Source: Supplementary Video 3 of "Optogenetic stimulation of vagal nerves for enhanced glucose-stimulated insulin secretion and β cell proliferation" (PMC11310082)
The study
The authors develop two optogenetic ways to stimulate vagal nerves in mice and test what this does to pancreatic islets and other abdominal organs. ChAT-ChR2 mice carry the blue-light-sensitive channel ChR2, fused to EYFP, in cholinergic neurons. In the method used here (LED-oVNS), an optical fibre in a silicon cuff around the subdiaphragmatic oesophagus delivers 470 nm light to the vagal trunk.

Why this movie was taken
To check for effects outside the pancreas. The mouse is anaesthetised, the abdomen opened at the ventral midline, and the exposed intestines filmed in colour under a stereomicroscope (single view). Dark blue spots are tissue dye marks; the authors tracked a mark with motion-analysis software (Kinovea), and the thin blue line is probably its tracked path. A blue or magenta tint is probably the LED light. The caption labels this movie 'after LED-oVNS'; a companion movie shows 'before'. Motion was measured over 10 s periods, but the frame interval and scale are not given. The white strip is not explained.

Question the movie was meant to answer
Does the intestine move during vagal photostimulation, and how does the marked spot move over time?

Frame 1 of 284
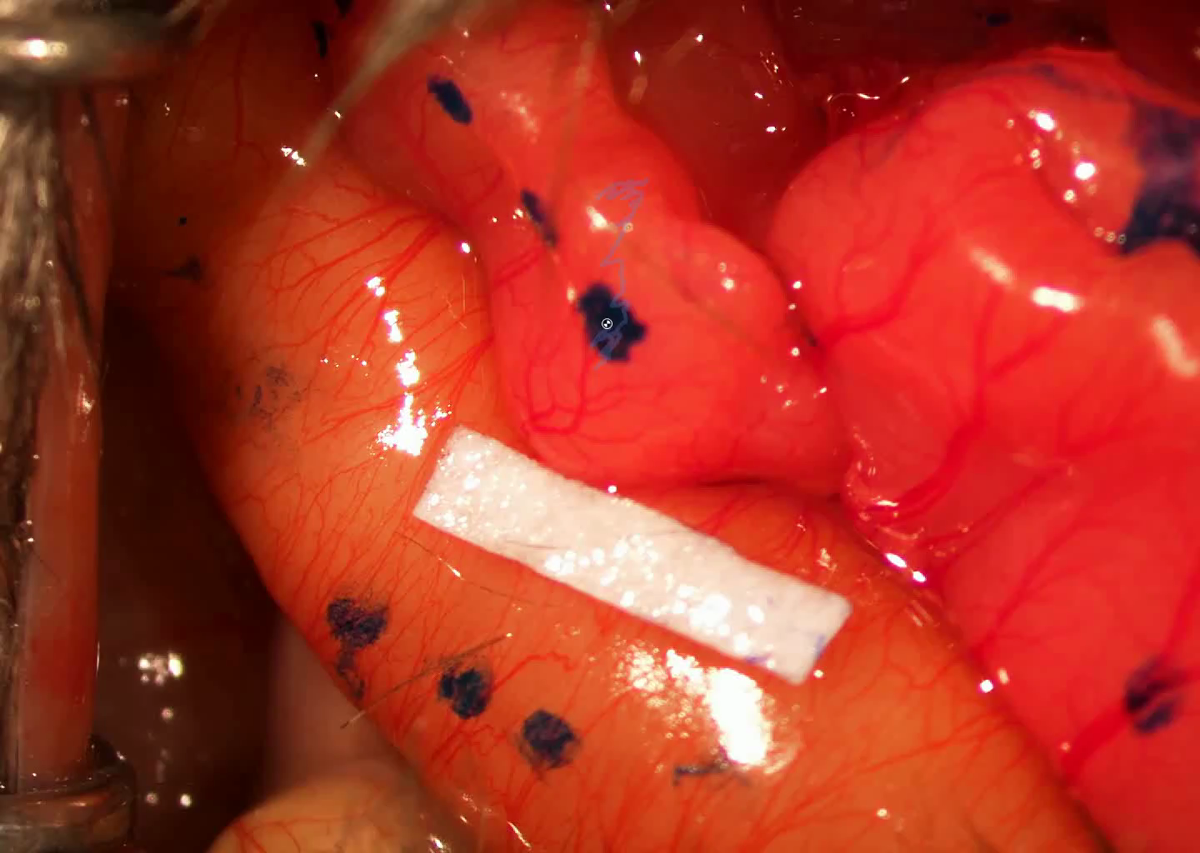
The intestine is a muscular tube that moves by itself. In the gut generally, interstitial cells of Cajal pace the smooth muscle with slow waves, and the myenteric plexus decides which waves become contractions. Circular muscle narrows the tube, longitudinal muscle shortens it, and together they mix and propel the contents. Vagal efferents mostly do not drive the muscle directly: in mouse small intestine they end within the myenteric plexus, mainly around cholinergic and nitrergic neurons (PMC3906221). Their acetylcholine excites enteric neurons through nicotinic receptors, and excitatory motor neurons then release acetylcholine onto muscarinic receptors on muscle and Cajal cells. Here, ChR2 should let light at the oesophageal cuff depolarise cholinergic vagal fibres upstream, testing whether that command reaches the gut wall.

The exposed loops look perfused, with fine serosal vessels filled with blood. A wide, smooth-walled loop appears relaxed or distended by its contents, while the narrower loop carrying the tracked dye mark tapers and bulges along its length, suggesting uneven muscle tone, though folding could give the same shape. One frame cannot show contraction. The faint path drawn from that mark, apparently the whole recording laid over the first frame, suggests the wall will shift mainly one way along the loop with small sideways excursions, but not whether local muscle, a neighbouring loop or breathing moves it. No light tint is evident, so stimulation timing cannot be read here.

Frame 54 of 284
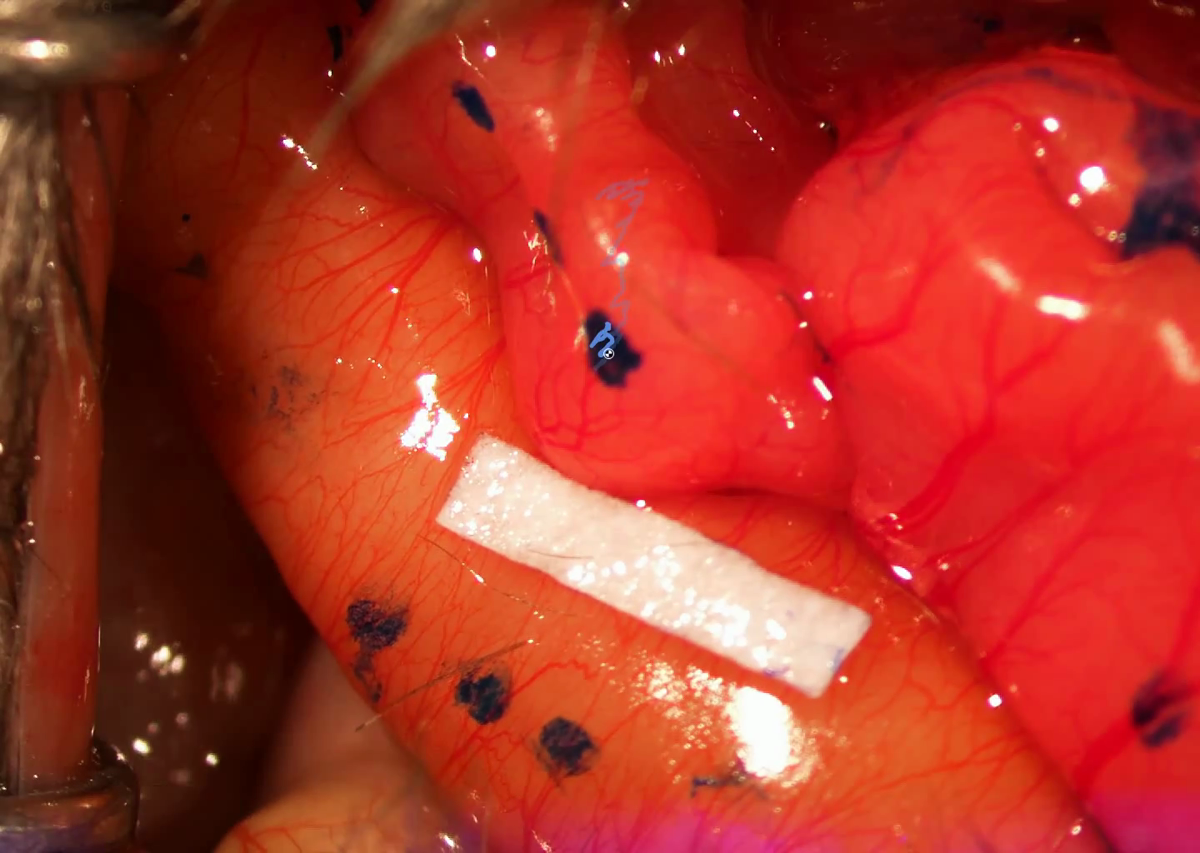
Cholinergic vagal fibres are probably being driven by regular light pulses now: after a short dark lead-in, the first flash comes at frame 24 and others follow every five or six frames, the latest just ending along the lower border. Each flash should open ChR2 and depolarise the axons, with the enteric circuit relaying the signal to muscle.

The gut responds so far with modest repositioning, not an obvious contraction. The narrow loop bends: its upper dye mark moves sideways, as the wide loop does, while the tracked mark slides along the loop and the notch beside its bulge sharpens, perhaps from local muscle tone or folding. A small slide this way is already present before the first flash, so light need not have started it. The spacing between marks on both loops hardly changes, so the wall has not clearly shortened, and the wide loop seems passively carried. The retractor barely moves, ruling out camera drift.

All loops also jerk together and recoil within a few frames, once in the dark and again about 24 frames later, which is probably breathing. Stray light also reaches the gut, where enteric cholinergic neurons may carry ChR2, so vagal relay is not the only possible route.

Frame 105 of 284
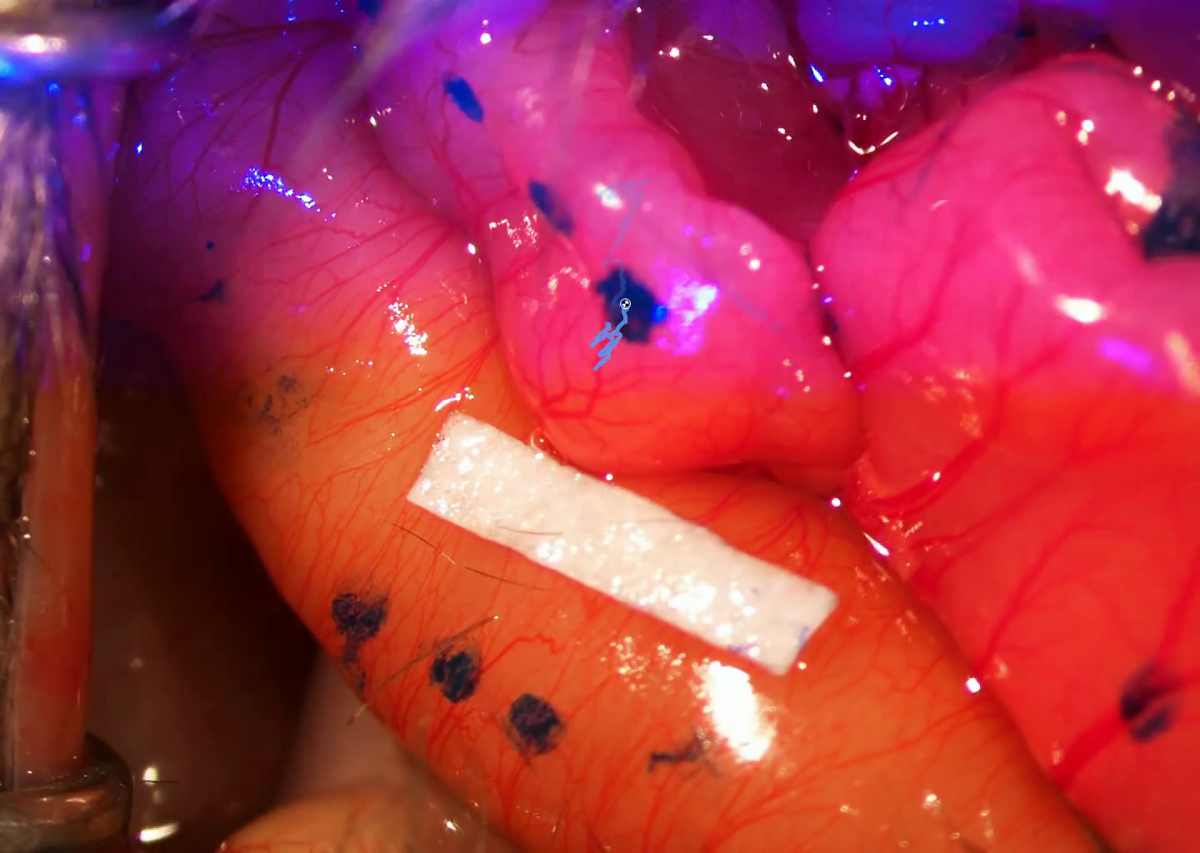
The gut wall is not twitching with each light pulse: the field flashes about every six frames, yet the loops hardly move from one pulse to the next; the partly lit frames reflect camera readout. Smooth muscle is probably too slow to follow single pulses, since enteric relay, calcium release and myosin phosphorylation would blur them into a change of tone.

Over the longer interval, the narrow loop keeps sliding the first way until about frame 67, then reverses and moves back up along its recorded path. Its tracked mark passes its earlier positions, while the notch beside the bulge opens into a smoother, fuller contour. That reversal suggests passing tone or refolding rather than a fixed constriction. Its upper marks lie slightly closer together, compatible with mild longitudinal shortening, but the loop has also rolled, which could foreshorten it. The wide loop shifts in a different direction and the neighbouring loop draws away, so the loops are rearranging, not moving as one block.

The shared jerks recur near frames 67 and 91, still about 24 frames apart, and each recoils within a few frames. Breathing can therefore explain the jerks but not the lasting shift, for which vagal drive and spontaneous motility remain possible causes.

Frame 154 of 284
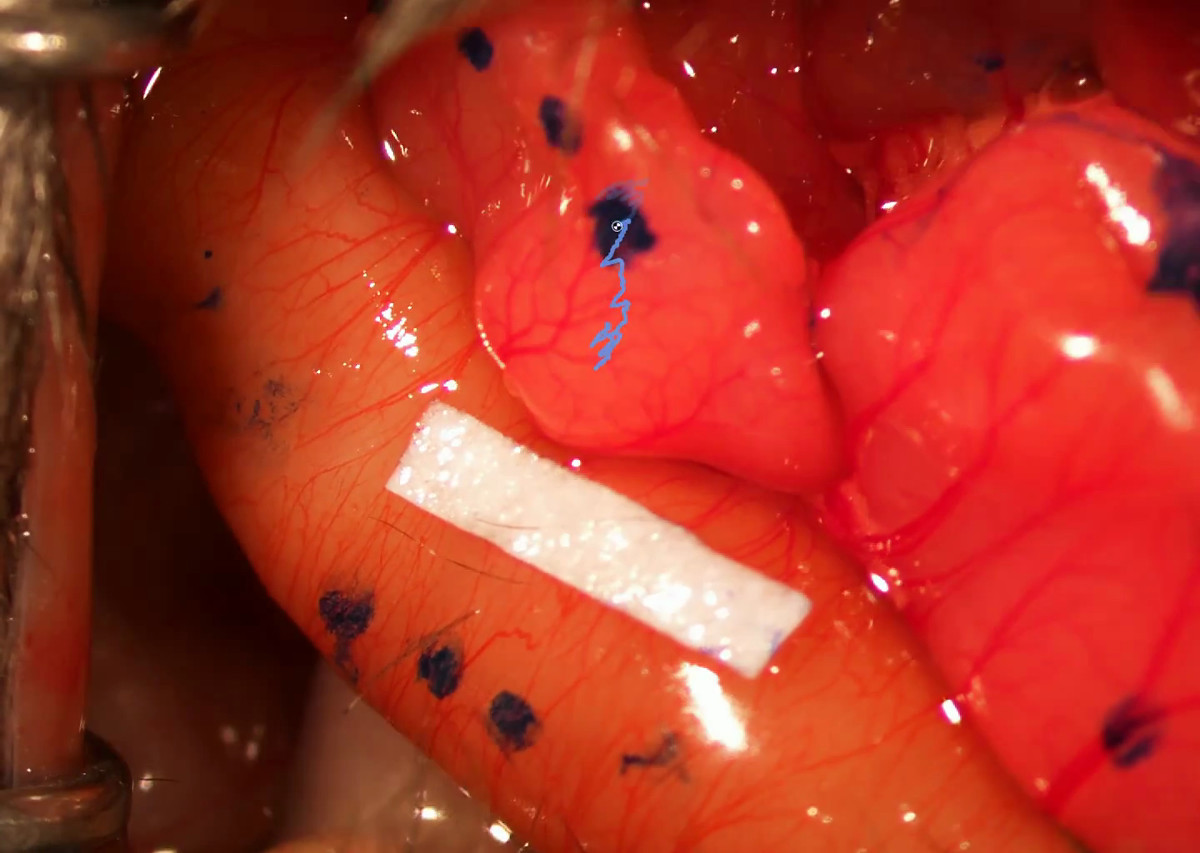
The narrow loop is being pulled or rolled much further along its own axis, a slow change that builds up over many light pulses. Its tracked mark has travelled about one of its own lengths in this interval, far more than it moves during one pulse cycle. The vessels near the mark shift with it, while the loop's lower border rises much less and a large vessel emerges along it, so wall that was underneath has probably rolled into view.

The three marks now lie closer together, most clearly the upper pair. Longitudinal muscle shortening would do this, perhaps through vagal excitation of myenteric motor neurons, but so would the upper loop tilting away. The wide loop drifts the same way but only about a fifth as far, its marks keeping nearly the same spacing, and the neighbouring loop's upper border recedes the opposite way, which argues against whole-field drift. The brief jerk shared by all the loops at this frame continues the earlier series, so it is probably breathing and adds little to the net travel. Despite small reversals, that travel is largely one-way. Without the 'before' movie, light dependence remains unproven.

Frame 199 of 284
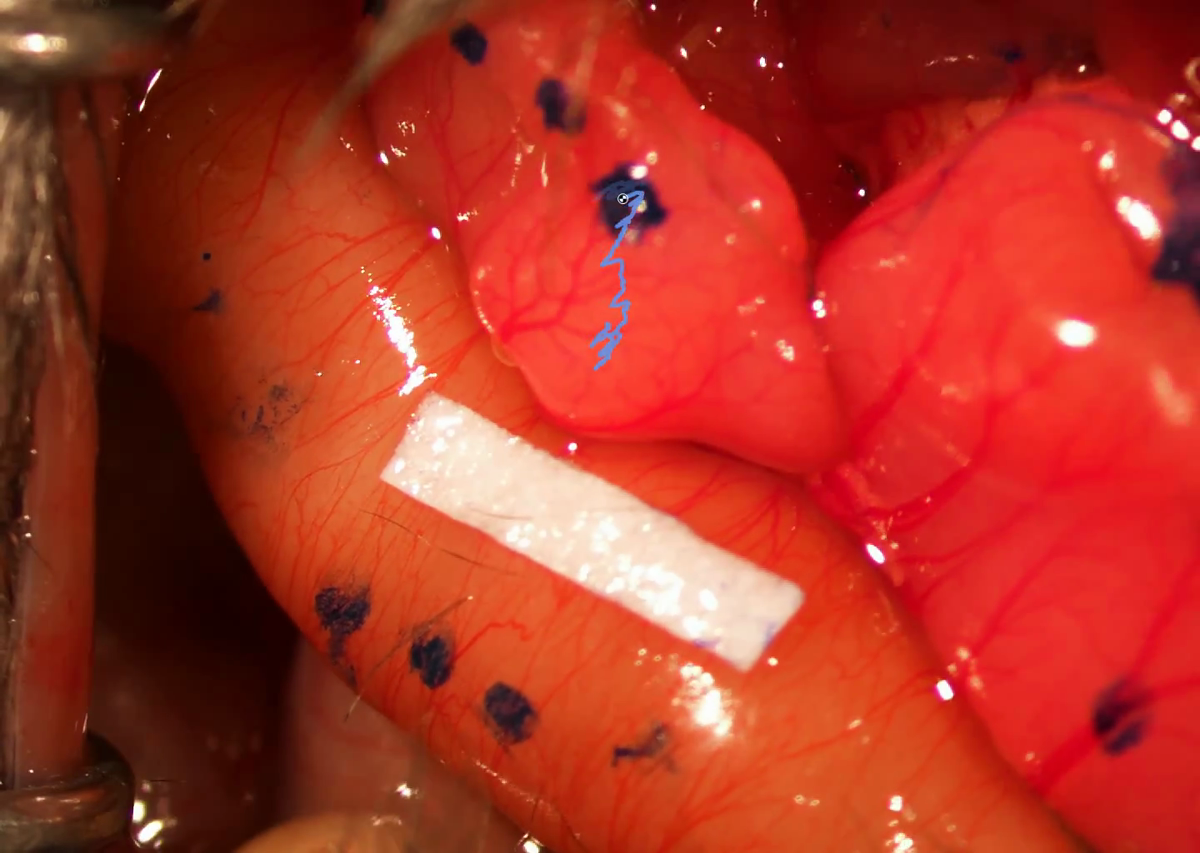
The narrow loop is still being carried along the same path, but now more as a whole segment than by progressive local shortening. Its tracked mark advances only a little further and nears the far end of the recorded path. Spacing among its three marks is almost unchanged, and its lower border, which had lagged behind, now follows. Any longitudinal shortening has therefore probably levelled off, while pull from attached gut or mesentery, or sustained tone elsewhere, repositions the loop.

The wide loop drifts slightly the same way with its marks evenly spaced, so it is probably a passenger. The neighbouring loop's upper border now also advances in that direction, reversing its earlier retreat and weakening my argument against a shared shift.

Light pulses arrive six frames apart here. An abrupt sideways step shared by the loops follows the latest pulse but not the one before; it belongs to the series of jerks that recur only about every 21 to 24 frames, near frames 178 and 199, so breathing fits better than a pulse-locked twitch. Slow vagal modulation and spontaneous motility both remain possible for the slow drift.

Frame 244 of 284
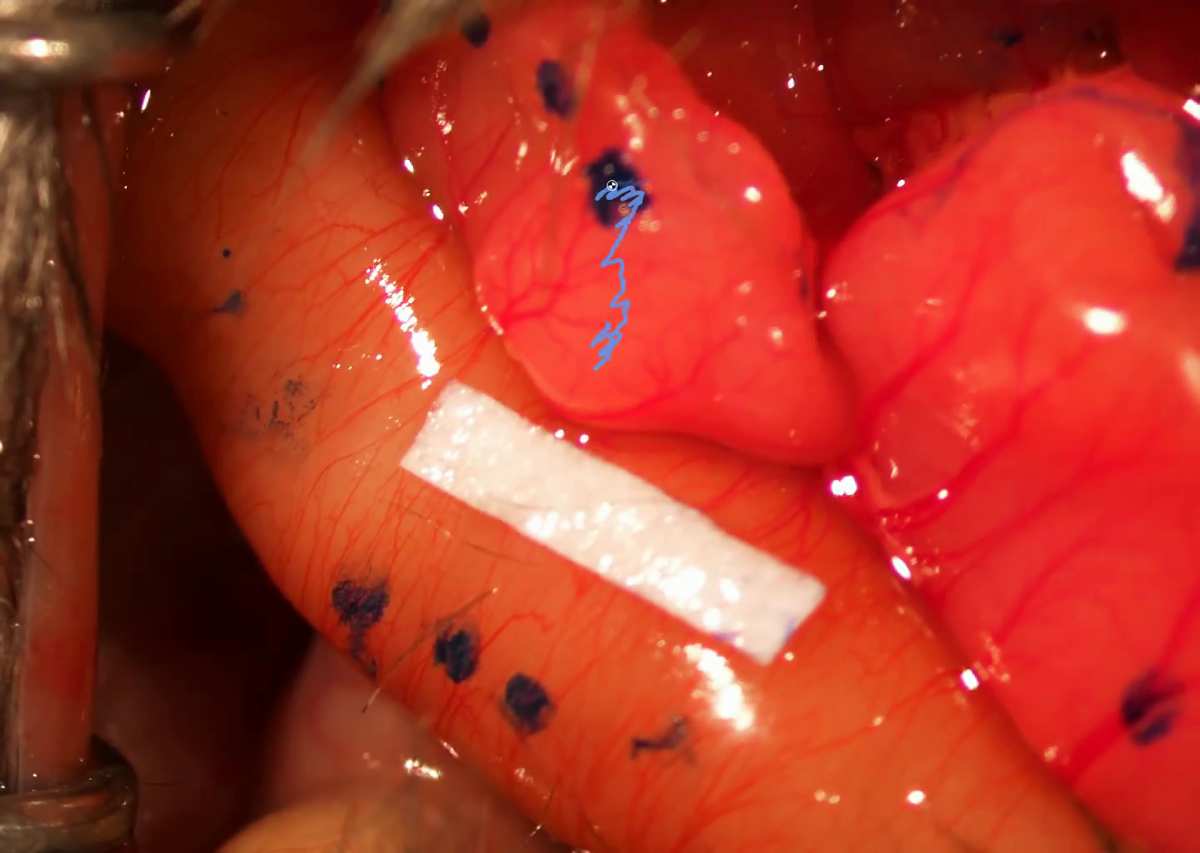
The narrow loop has almost stopped travelling along its axis, although light pulses continue. Its tracked mark has advanced only slightly, about as much as the wide loop has shifted that way, and its path now zigzags mostly sideways. Whatever pulled the loop has probably come into balance with the stretch of its mesentery and attached gut, rather than being reinforced by each pulse.

The loop is still reshaping. Its row of marks has turned more upright and the upper pair sits closer again, so shortening had not fully levelled off as I suggested, though rolling or tilting could give the same result. The wide and neighbouring loops have shifted sideways together, opposite to the tracked mark, while the wide loop's marks stay evenly spaced but slightly closer, consistent mainly with passive carriage or a change of tilt.

A small shared sway begins before the light appears and reverses afterwards. It continues the regular series, near frames 218 and 241, and makes part of the zigzag, again favouring breathing over a pulse-triggered twitch.

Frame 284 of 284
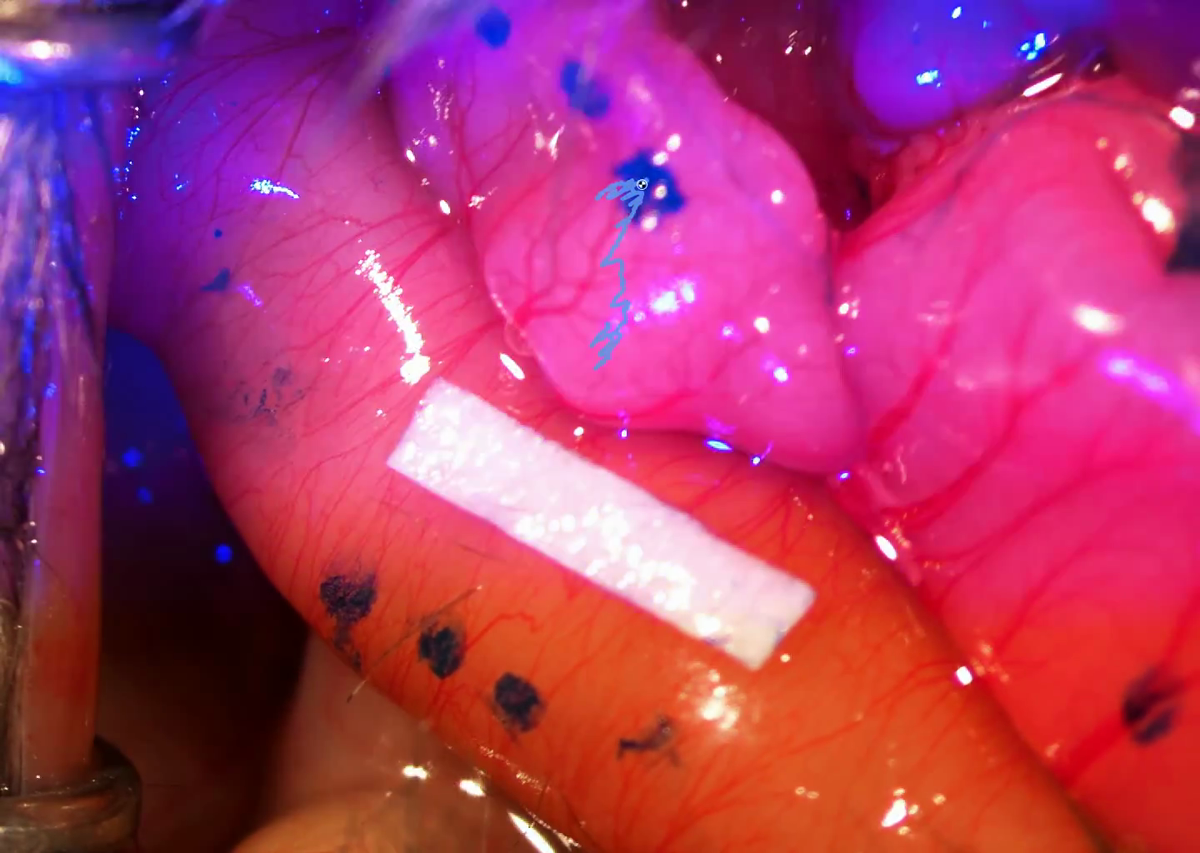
The narrow loop has stopped advancing along its axis and now swings sideways, so the pull that carried it earlier has probably given way to local bending or rolling. Its tracked mark sits at almost the same height as before, but its marks and vessels have moved toward the neighbouring loop. Meanwhile the wide loop has slipped the opposite way with its marks evenly spaced, so one shared breathing movement cannot explain both.

The upper pair of marks has spread apart again while the lower pair has hardly changed. The closer spacing I read as continued shortening was therefore reversible: relaxing longitudinal muscle or a change in tilt.

The wall stays nearly still through the latest flash and the dark interval after it; a slight shared step begins just before the next flash, again favouring breathing. The intestine clearly moves during photostimulation, mostly as slow, net one-way travel followed by a stall. Slow vagal-enteric modulation could produce this. In the 'before' movie the same mark drifts only about a fifth as far, which fits a light effect, but one pair of recordings cannot exclude a spontaneous contraction.

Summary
The gut wall moves when enteric neurons and interstitial cells of Cajal set the tone of circular and longitudinal muscle. Vagal cholinergic axons should adjust that tone by exciting enteric neurons. Light first appears at frame 24, after a short dark lead-in, then flashes mostly every five or six frames. Near frames 122 and 127 and at 198 the fully lit frame is missing, probably through skipped video frames, so timing there is slightly uneven.

Two movements are superimposed. All loops jerk together and recoil about every 20–24 frames, starting in the dark; this is probably breathing. The slow movement is different: the narrow loop slides one way until about frame 67, then reverses, with little net travel at frame 105. Its largest advance comes between frames 105 and 154, slows by frame 244, and turns sideways by frame 284. The spacing of its upper marks falls by about 30% by frame 244, then partly recovers; the lower pair falls by about 17% and stays there. The wide loop shifts about a third as far; its marks draw up to about 11% closer. Local muscle tone, rolling and pull from attached gut probably combine here.

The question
Partly. The intestine clearly moves during photostimulation: frames 1, 105, 154, 244 and 284 show the tracked mark travelling nearly two of its own lengths, mostly one way along the loop, with small sideways zigzags. If the white strip is the one labelled 0.50 cm in the companion near-infrared movie, that is about 1.7 mm. The narrow loop outpaces the wide loop while the retractor barely moves, so camera drift cannot explain it.

In the companion 'before' movie, with the same loops and no light, the jerks keep the same rhythm and similar size, but the mark's slow travel is only about a fifth as large and its row of marks shortens by about 4%, against about 23% here. Slow movement is therefore greater during light in this pair. The pair does not prove that vagal light causes it: the main advance comes long after light onset, no step repeats with each flash, and spontaneous contraction clusters in isolated mouse intestine come only about once a minute (PMC7817771), so a short unlit recording could miss one.

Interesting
1. The narrow loop's upper segment shortens more than its lower one, and partly recovers. This could be regional longitudinal contraction, or tilt. Confidence is low to moderate. Two-camera 3D tracking of a denser mark grid, with atropine or hexamethonium, would separate these.

2. The loop's main displacement builds over many pulses and then stalls while flashes continue. The enteric circuit may integrate vagal input slowly, or the mesentery may limit travel; a spontaneous contraction could look the same. I am confident of the time course, not its cause. Randomised light-on and light-off blocks lasting several minutes, with intraluminal pressure recording, would test it.

3. The zigzags in the tracked path are mostly the shared jerks. If each movie is one 10 s period, they come about 75 times a minute, faster than slow-wave contractions in mouse intestine (about 37–40 a minute, PMC7817771), and they occur without light. Total path length would therefore count breathing as motility; subtracting the wide loop or recording respiration would correct this. Confidence is high for the rhythm, moderate for breathing as its cause.

4. Stray light washes directly over the gut. If enteric cholinergic neurons express ChR2 here, they could be activated without the vagus. The exposure is certain; an effect is speculative, since intensity and penetration are unknown. Shielding the gut, cutting the vagus below the cuff, and illuminating ChR2-negative mice would test it.

